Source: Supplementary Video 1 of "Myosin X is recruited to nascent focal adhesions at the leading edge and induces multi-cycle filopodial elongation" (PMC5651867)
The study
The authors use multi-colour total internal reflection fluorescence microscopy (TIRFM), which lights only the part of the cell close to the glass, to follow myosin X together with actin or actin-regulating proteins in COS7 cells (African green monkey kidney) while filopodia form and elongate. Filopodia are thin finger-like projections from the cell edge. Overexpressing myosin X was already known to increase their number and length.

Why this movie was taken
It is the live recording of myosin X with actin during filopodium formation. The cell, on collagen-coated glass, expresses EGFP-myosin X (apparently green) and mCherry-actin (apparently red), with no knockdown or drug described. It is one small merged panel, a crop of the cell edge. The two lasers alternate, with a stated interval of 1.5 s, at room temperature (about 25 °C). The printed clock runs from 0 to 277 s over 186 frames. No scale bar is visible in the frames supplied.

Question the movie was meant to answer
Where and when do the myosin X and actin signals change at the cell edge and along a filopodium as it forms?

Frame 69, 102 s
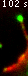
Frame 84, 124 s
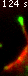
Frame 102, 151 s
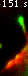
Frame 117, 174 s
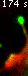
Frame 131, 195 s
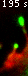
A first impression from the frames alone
The myosin X cluster slides along the margin, stops, brightens sharply and only then launches outward. In the frames, the cluster that appears near the old knob at about 132 s moves along the edge away from the mature filopodium until about 162-166 s. It stops at a corner at 174 s and goes from a drawn-out streak to a saturated compact spot by 181 s. It moves only slowly until about 187 s, then drives outward. The switch from sideways to outward motion coincides with the sharp brightening. Sideways motion of filopodial precursors and of myosin X at leading edges is known from other work. The less explained part is what arrests the sliding. Inference: the cluster may be captured, for example by a new integrin adhesion on the collagen or by filaments converging from both sides, and capture rather than first appearance may be the committing step. The far cluster lasted over a minute without this stop-and-brighten step. Identity of the sliding cluster from 132 to 174 s is probable, not certain.

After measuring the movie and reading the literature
Two sliding myosin X spots merge, then launch
In this one launch, one myosin X spot slides along the cell edge and appears to merge with a second spot before the new filopodium shoots out, an event that the paper already marks with arrows in its Figure 2A.

What cannot be tested comes first: the cause of the sideways stop. It needs an adhesion marker or a perturbation in the same event, and this movie has neither. All that follows concerns one launch.

A myosin X spot appears at about 132 s near the old knob and moves about 9 pixels along the cell edge, away from the mature filopodium, until roughly 162-171 s; its sideways speed then falls to zero within error. Around 160 s it spreads into a streak, so its identity is probable, not certain.

The first reader treated the far cluster as a bystander. It is more likely a participant. It drifts slowly in the same direction while the near spot catches up, then becomes a streak joined to the launching corner and disappears. Between frames 115 and 121 the far portion falls by about 1,190 units and the main spot gains about 840, while the margin total is flat around 4,200. The total then rises about 29%. Merger is therefore the best account of the first brightening, though far material entering the spot is inferred. Several measurements limit this: the budget does not match exactly, margin signal had roughly doubled during the sliding, pixels clip from frame 121, and the old knob also rose 12-14%, so part of the gain could be a shared brightness change.

The switch to outward motion is not clean. The spot already moves outward with the bulging margin at 0.18 pixels per second during sliding, with no step at the stop. It slows briefly in frames 121-126, then extends fast from about 188 s, so the reader's slow-then-fast launch is right.

Three other movies show a margin launch. None of the three shows a two-spot merger. Two show a small drift ending before strong brightening, but in all three outward motion starts before or during brightening. In Video 4 an integrin bump precedes the myosin X spot. Sampled frames of Videos 5 and 6 show no margin launch.

The source paper reports this event. Figure 2A places arrows on two puncta from 140 to 185 s, and the legend calls it lateral movement and then fusion. The Discussion proposes movement toward a nascent adhesion, close to the reader's capture idea. Integrin-beta1 or vinculin knockdown did not notably alter filopodium number, which weakens adhesion capture as an obligatory step without testing arrest directly.

I judge the finding real in outline, misread as a single arrested cluster, and already published. Only a timing and an approximate intensity budget for one launch are added here.

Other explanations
1. Capture by an adhesion at the corner (about 30% that it contributes; compatible with merger). For: in Video 4, 1 event, an integrin-channel bump appears by frame 7 before the myosin X spot rises at frames 12-16; the paper says integrin and vinculin accumulate first. Against: no adhesion marker here; integrin-beta1 or vinculin knockdown did not notably change filopodium number, although this tests number, not arrest.
2. Sliding spot disappears and an unrelated spot forms at the corner (about 15%). For: streak and peak jump in frames 106-109. Against: near-continuous kymograph; the authors follow the same puncta.
3. Brightness, TIRF depth or illumination change as main cause (about 10%). For: old knob rises 12-14% from frame 115 to 120-125, and it is itself clipped. Against: main spot rises about 46% from frame 115 to 121 while far signal falls.
4. Display clipping makes the spot look compact (about 3% as main cause). Against: the rise began before frame 121.

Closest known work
Nearest, opened: PMC5651867, the source paper. Same movie, same event, lateral movement and fusion arrowed. Left over: only my timing of the stop and an approximate intensity budget for one launch, not a new biological finding.
Opened, passages only: PMC8352590 (introduction says MyTH4-FERM myosins, VASP and formin coalesce into puncta at initiation; no sliding measurement in passages seen) and PMC10790087 (Myo10 tip speeds and tail constructs; no lateral arrest in passages seen).
Not opened: Tokuo et al. 2007, J Cell Biol, which I take to be the source's ref. 5 for earlier lateral movement; PMC2910478 and PMC8456781, search abstracts only.

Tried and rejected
Sharp stop-brighten-launch order: rejected; outward motion shows no step at the stop and starts before or during brightening in 3 of 3 other launches. Far cluster as a bystander control: not supported; its signal disappears as the main spot grows. Convergence from both sides: rejected; both spots drift the same way until about frame 113. Repeated frames: none. Illumination change: not fully excluded, old knob +12-14%. Adhesion capture: not testable here. Video 4 tracking before frame 12 picked unrelated bright pixels and was not used. A search for VASP/lamellipodin tip-complex fusion did not return the paper sought.

